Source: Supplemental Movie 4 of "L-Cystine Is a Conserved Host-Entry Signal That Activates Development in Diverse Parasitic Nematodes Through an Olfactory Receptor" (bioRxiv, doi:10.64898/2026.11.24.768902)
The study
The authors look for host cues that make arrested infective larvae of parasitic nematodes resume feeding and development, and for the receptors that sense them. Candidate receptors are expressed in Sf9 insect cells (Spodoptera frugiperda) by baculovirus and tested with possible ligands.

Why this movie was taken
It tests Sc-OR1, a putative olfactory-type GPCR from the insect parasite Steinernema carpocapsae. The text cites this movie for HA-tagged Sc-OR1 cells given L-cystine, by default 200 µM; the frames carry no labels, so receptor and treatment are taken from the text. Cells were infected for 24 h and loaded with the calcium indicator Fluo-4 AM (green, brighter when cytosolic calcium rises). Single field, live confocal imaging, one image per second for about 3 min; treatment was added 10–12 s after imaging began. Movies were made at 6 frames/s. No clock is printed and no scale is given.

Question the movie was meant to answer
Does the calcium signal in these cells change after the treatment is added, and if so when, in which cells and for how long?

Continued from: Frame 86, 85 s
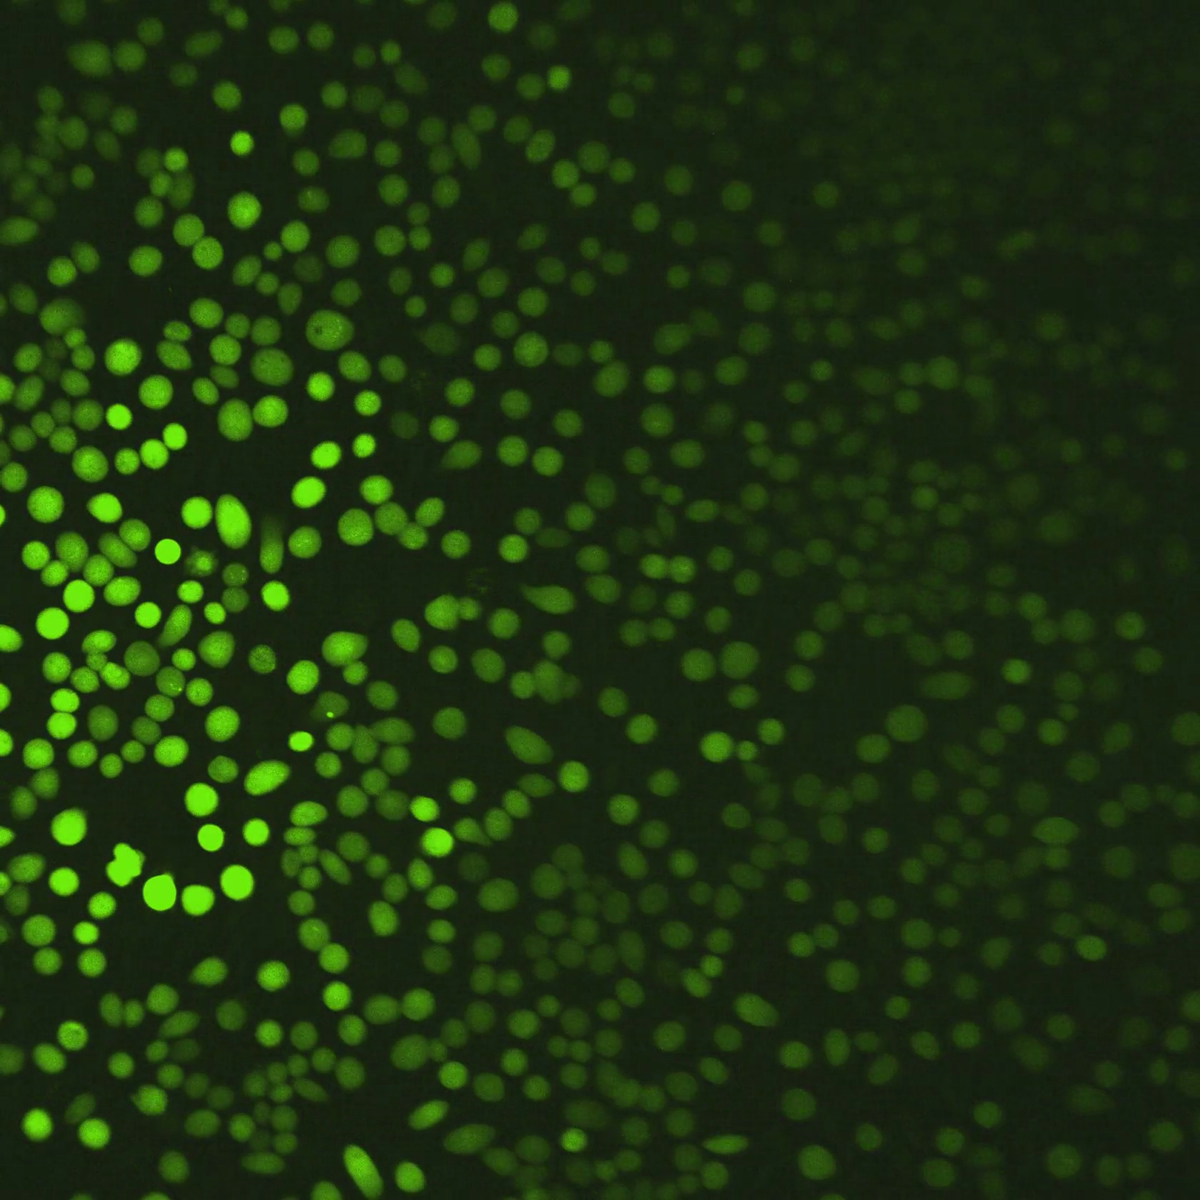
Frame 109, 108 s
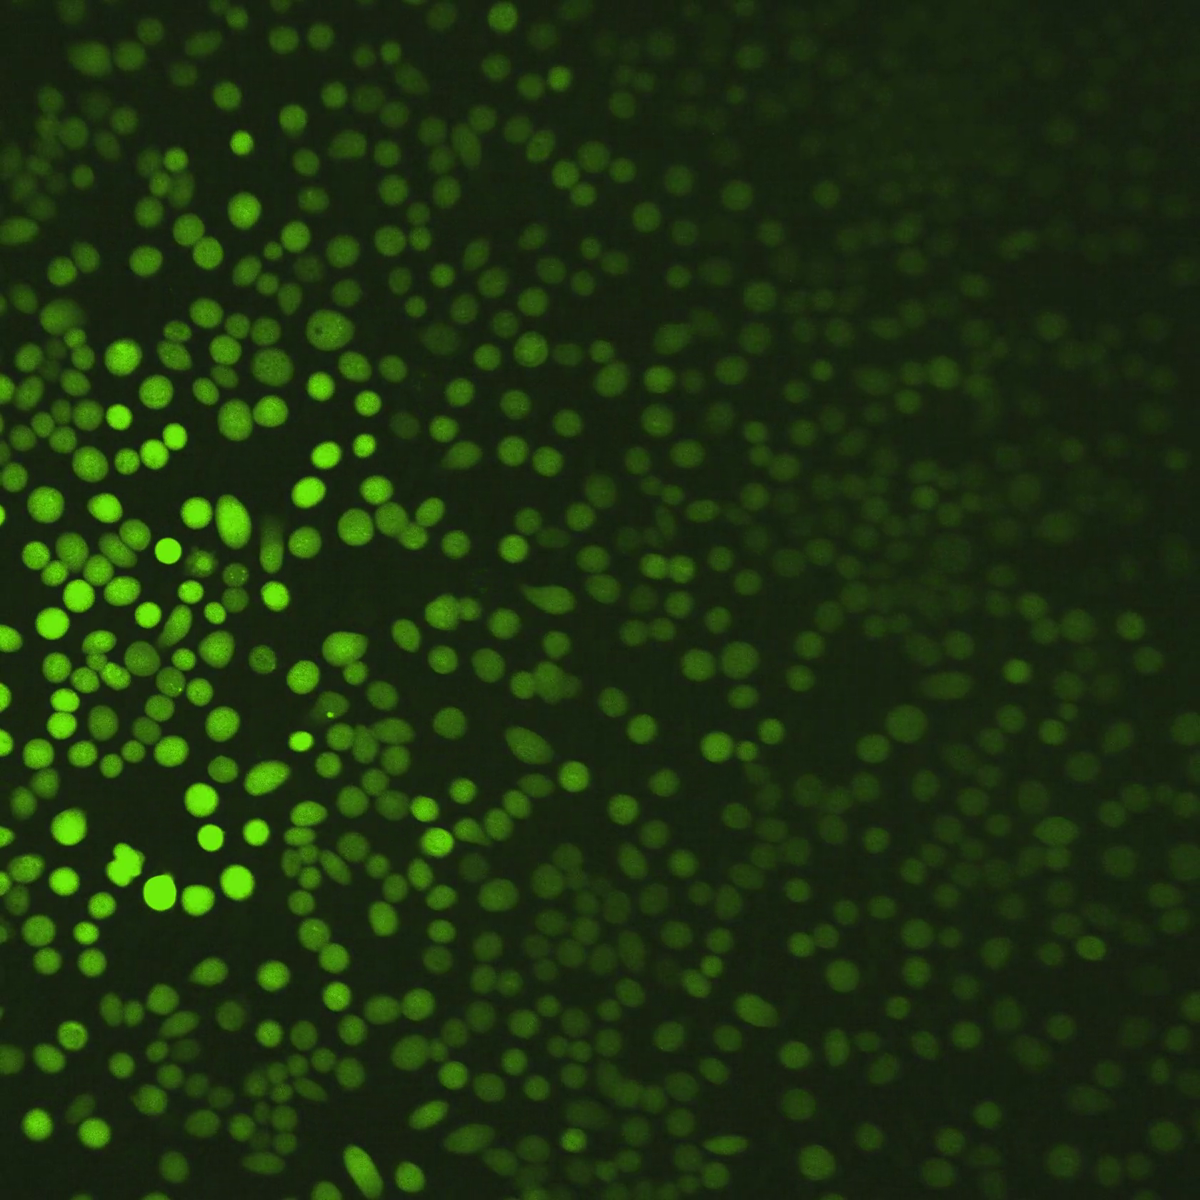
Cells on the initially dim side have completed their recovery by 108 s: the first responders are on average back at their starting level, once the darker background is allowed for. Late responders have come down to about half of their rise, and the decline there is slowing. Roughly four-fifths of responding cells are past the halfway point, and none oscillates or visibly fires again.

A full return in some cells shows that calcium removal works there, so a lasting block of the pumps or general membrane failure is unlikely. Cells that stay partly raised may have continuing entry, perhaps through store-operated channels, or a new resting balance. Some early cells end dimmer than they began, which suggests a little dye loss or bleaching on top of calcium recovery.

One bright cell at the edge of the initially bright side turns more mottled as it dims, but its neighbour dims equally. A faint ragged remnant fades almost completely. Sc-OR1's role stays open.

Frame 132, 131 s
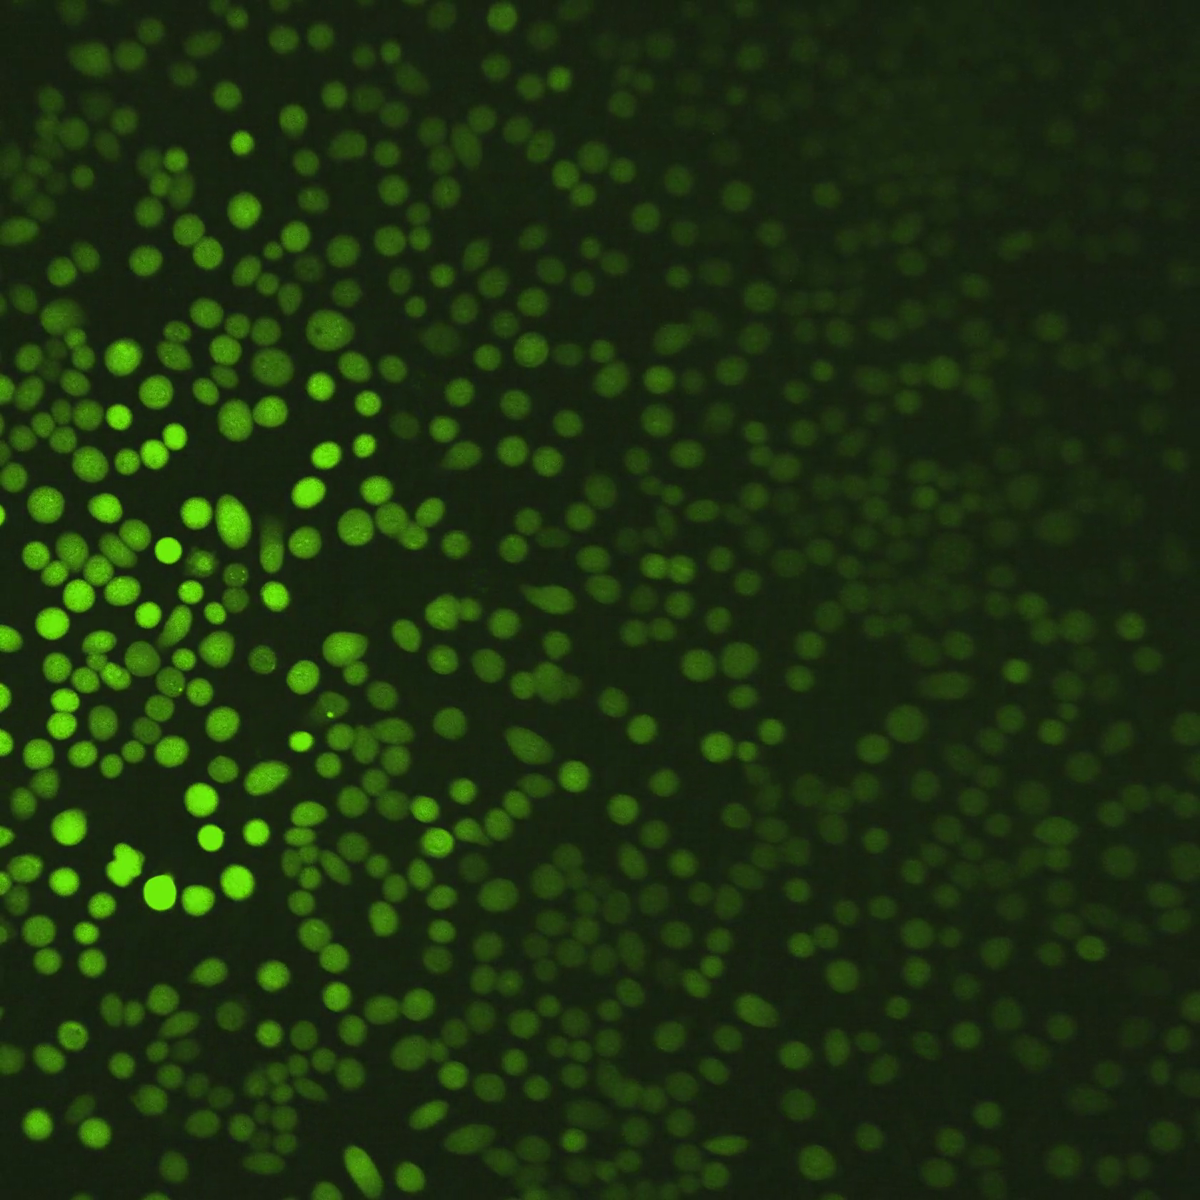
The population is settling at a new steady level by 131 s. Signal falls only slightly from 108 s, with first responders at rest and late responders keeping about two-fifths of their rise. Because imaging continues unchanged while the decline stops, the earlier fall cannot have been mainly bleaching. The remaining elevation in late cells probably reflects slow calcium entry balancing removal, though altered dye retention could contribute.

One responder near the border looks more ring-like, with darker areas inside, as it comes down with its neighbour; falling cytosolic calcium probably leaves organelle-held dye more visible. Another border-zone cell behaves differently. After holding above its start until about 113 s, it dims steadily and drops below its starting brightness while adjacent cells hold, so its membrane is probably leaking dye. Most cells remain intact.

Receptor-free cells and a vehicle addition would be needed to show whether the rise requires Sc-OR1 and L-cystine.

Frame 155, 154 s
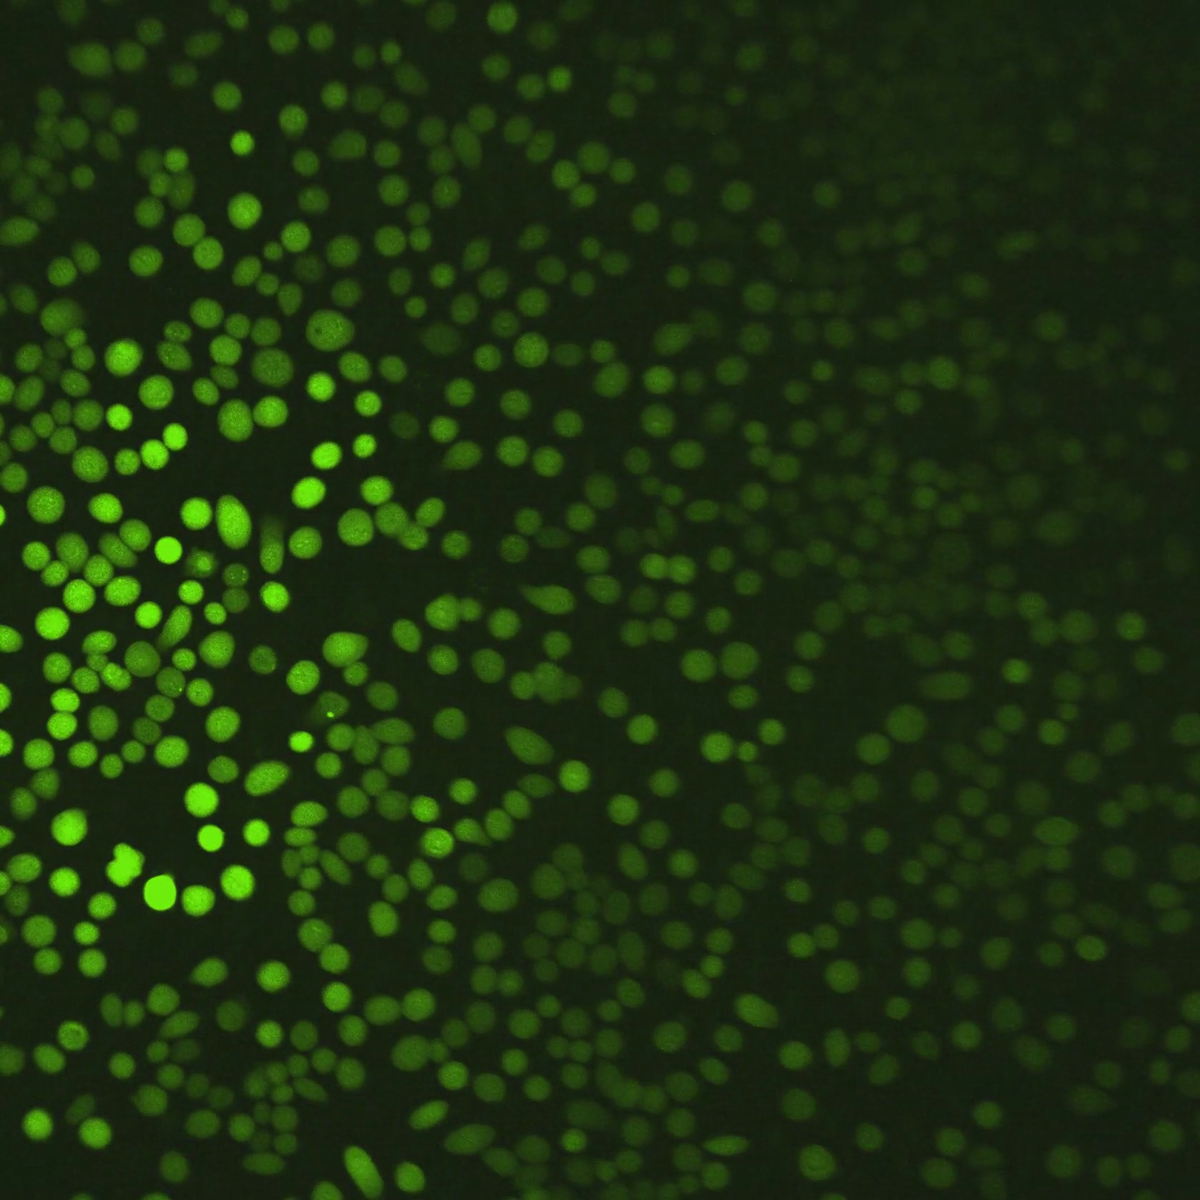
The cells hold their new level from 131 to 154 s, with essentially no change in the typical cell. First responders remain at rest, and late responders keep about two-fifths of their rise. This low, uneven steady state is what remains after partial recovery, not the original peak. Calcium entry and removal now seem balanced in the cells that stay raised. No cell clearly responds again or oscillates.

One early responder in the border zone departs from this steadiness: it continues to dim and is speckled by 154 s, well below its own starting brightness, while adjacent cells hold. Calcium falling to rest would not normally take it that low, so it has probably lost cytosolic dye through a failing membrane, leaving dye in organelles. Such losses remain isolated, so widespread lysis is not evident. The steady level does not strengthen the link to Sc-OR1.

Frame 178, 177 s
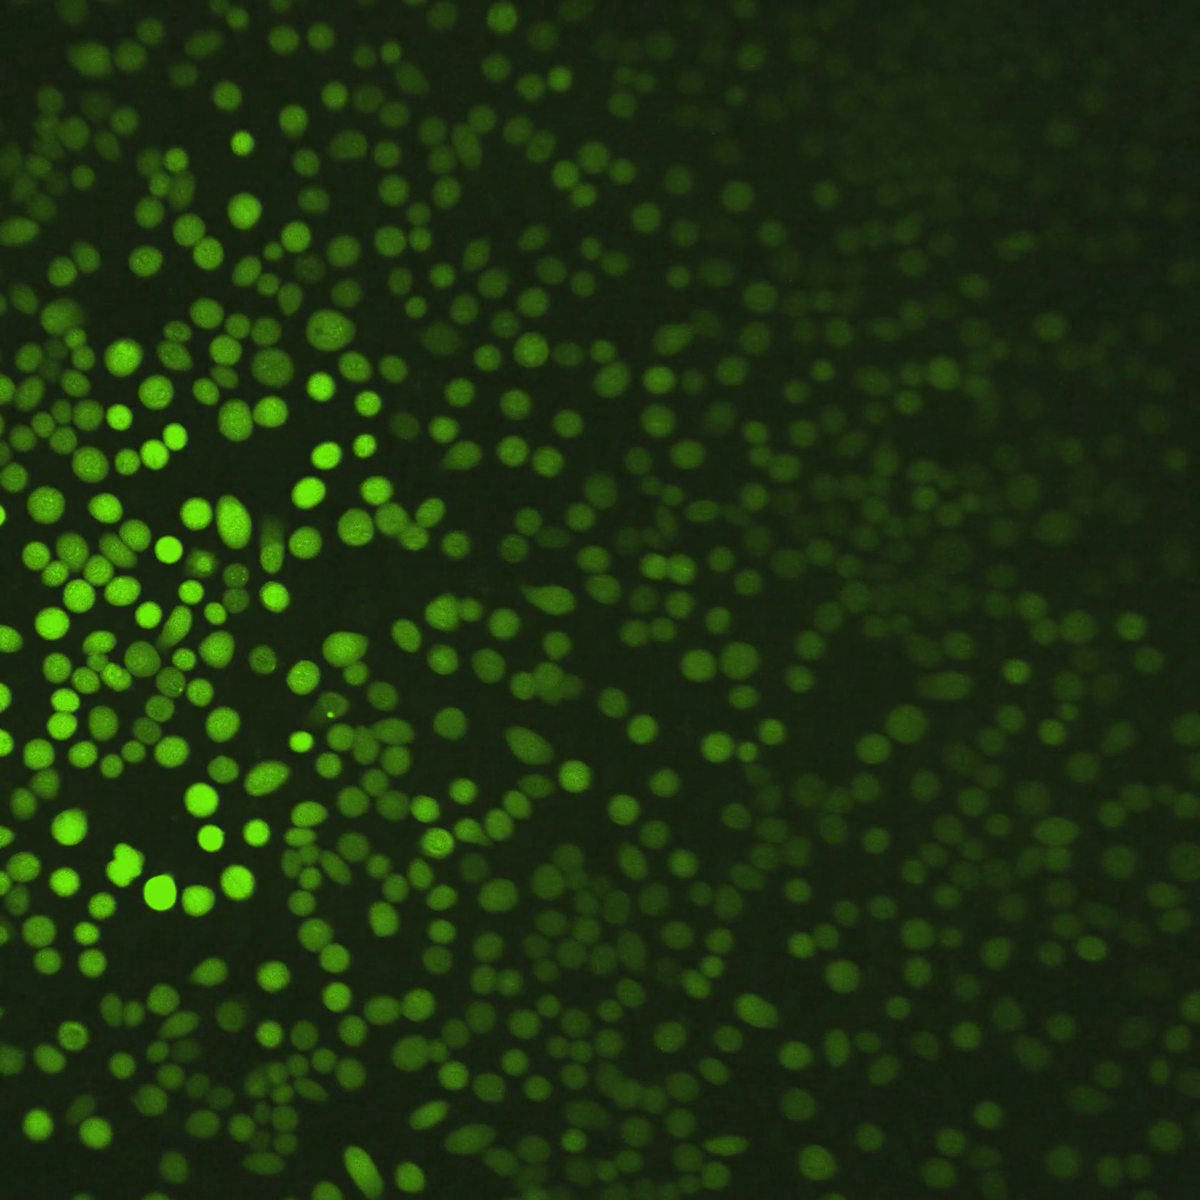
The cells stay at their settled level to 177 s. First responders are at rest, and late responders keep roughly two-fifths of their rise, about 140 s after it began. The typical cell brightens by only about 2% over this interval, shared across the field, so a small focus or illumination change explains it as well as renewed calcium entry. No cell clearly responds again or oscillates.

The dim, speckled cell in the border zone does not regain a smooth, bright signal. That favours lasting dye loss through a damaged membrane over a passing dip in calcium. Most other cells stay intact.

The movie therefore shows one rise and fall in most cells, recruited in the order solution probably arrived, complete where it began and partial where it ended. Without receptor-free and vehicle controls, it cannot assign that response to L-cystine acting on Sc-OR1.

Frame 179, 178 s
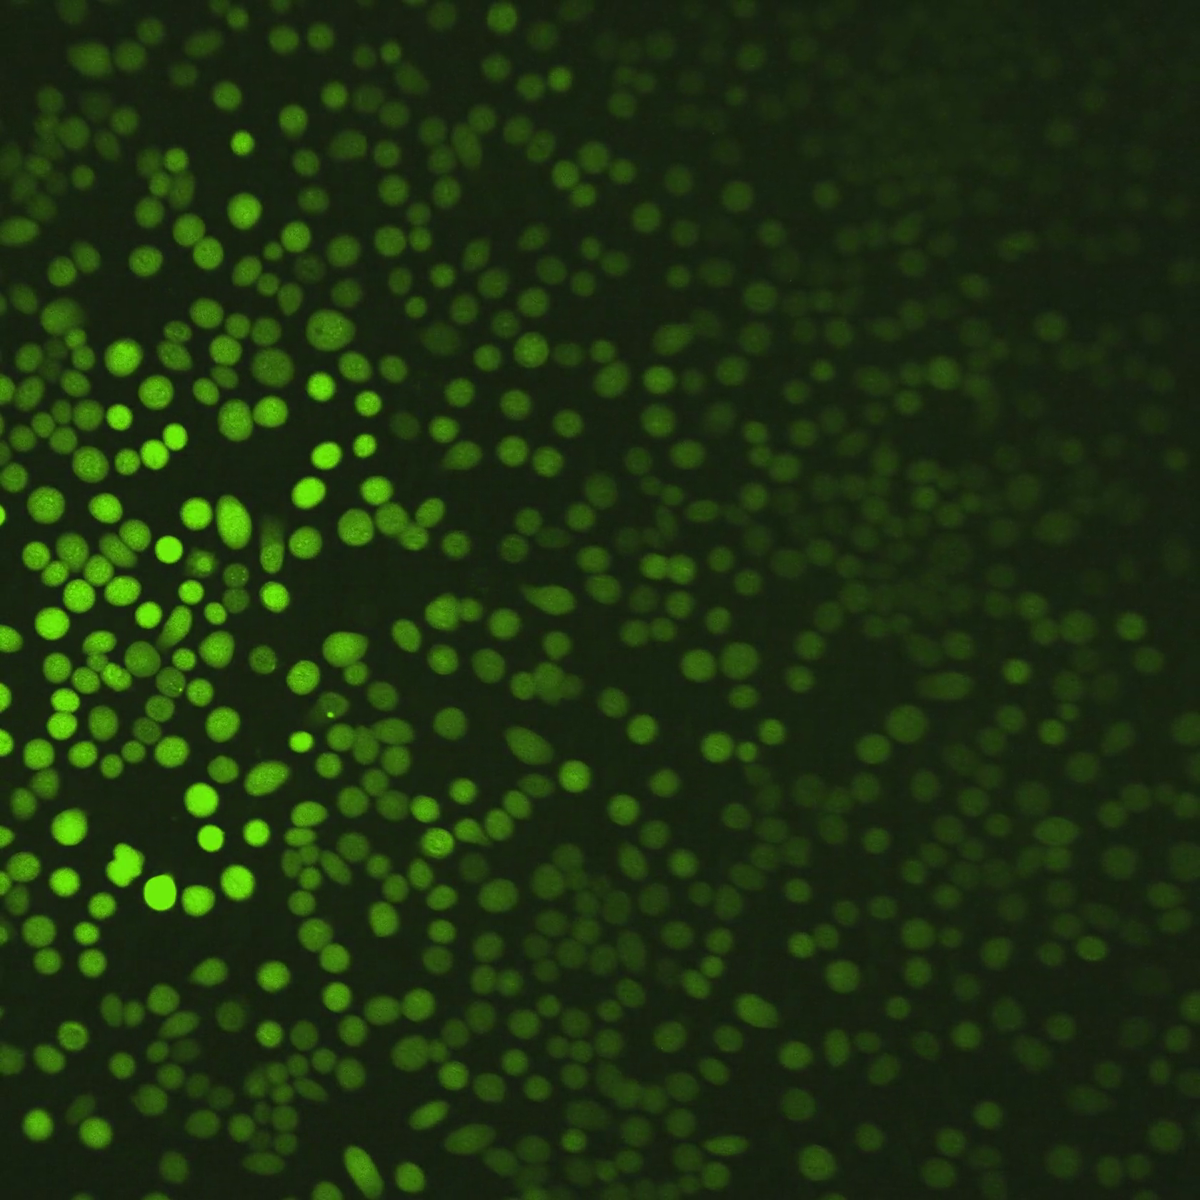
The cells end the recording in their settled state. Nothing visibly changes between 177 and 178 s: no cell joins, spikes or recovers, and the few dim, speckled cells stay as they were. One second is too short to show slow clearance by pumps.

By now most responding cells have lost more than half of their rise. First responders are on average at their starting level, while about one responder in seven, mostly among the late ones, never fell halfway. Almost no cell is near the top of the display range, so clipping cannot hide a fall. Slow continuing entry or reduced removal is my best guess for the cells still raised. When they would return fully to rest, and whether the response needs Sc-OR1 and L-cystine, cannot be answered from this movie alone.

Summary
Sf9 cells trap Fluo-4, which brightens when cytosolic calcium rises. If Sc-OR1 couples to a host Gq-type protein, L-cystine could release ER calcium and promote entry. Cells held baseline through 15 s. Calcium began rising at about 17-19 s on the initially dim side, crossed the border zone at 24-26 s, and reached the brighter side's far corner by 33-36 s. The haze between cells began to thin about two seconds before the cells rose in each part of the field, so solution probably arrived in this order and set the timing. Most cells climbed over several seconds to about twice their baseline; a minority rose more abruptly.

Recovery then swept across in the same order. First responders lost about a third of their rise by 41 s, two-thirds by 58 s and essentially all by 108 s. Late responders peaked at about 40-50 s, fell to half by 108 s and settled near two-fifths from 131 s. Pumps, desensitisation and fading release probably produce this. Bleaching cannot be the main cause, because cells imaged equally long declined at different times and the decline stopped while imaging continued. A few cells became dim and speckled, but most stayed intact.

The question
Yes, calcium signal changes after treatment. More than four-fifths of measured cells brighten, beginning about 5-9 s after the stated addition and recruiting the last region by 33-36 s. The 0 and 30 s frames show the rise; 58 s shows late cells bright while early cells decline; 131 and 178 s show the settled state. A cell typically spends about 42 s above half of its peak rise, ranging from about 26 s in the first region to about 76 s in the last; roughly one responder in seven never falls halfway. The response is thus mainly transient, with a partial residue in late cells.

The movie alone does not show that L-cystine or Sc-OR1 causes the rise. Three companion movies, whose treatments I could not identify, show that such recordings do not always contain this wave. In one similar dense field only about 3% of cells rise by half or more, scattered in time, and the signal otherwise stays flat for three minutes. In a second, a wave enters from the same side but climbs to about three times baseline and does not decline. In a third, with a different look and sparser bright cells, only scattered cells rise. The flat movie also shows no haze loss, so it does not prove that solution arrival alone is harmless. Identified receptor-free and vehicle controls are needed.

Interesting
1. Ragged remnants and extracellular haze lose signal as solution arrives, just before cells respond. Dilution, quenching, focus or pH could do this. Cystine's solubility in urine is lowest, about 1 mM, between pH 4.5 and 6.8 (PMC11465997); 200 µM is below that, but a concentrated stock may still be acidic or alkaline. The loss and its lead are clear, the cause uncertain. Test a pH-matched vehicle with an extracellular tracer dye.

2. Some cells rise steeply while close neighbours lag or climb slowly. This could reflect a threshold for ER release or channel opening, set by receptor or store level, or simply local mixing. I am moderately confident in the unequal timing, less in the mechanism, because one image per second and video encoding blur single steps. Test faster imaging, HA staining of the same cells, store depletion, and calcium-free medium.

3. Cells reached later recover more slowly and less completely. Stronger dye loading, which would buffer calcium, is not an obvious reason: within a region, cells with a brighter baseline do not recover more slowly overall. A more gradual or longer-lasting stimulus, continuing calcium entry, or differences in receptor level could explain it. The pattern is well supported, the cause is a guess. Test uniform perfusion with washout, calcium-free medium, and a ratiometric indicator.

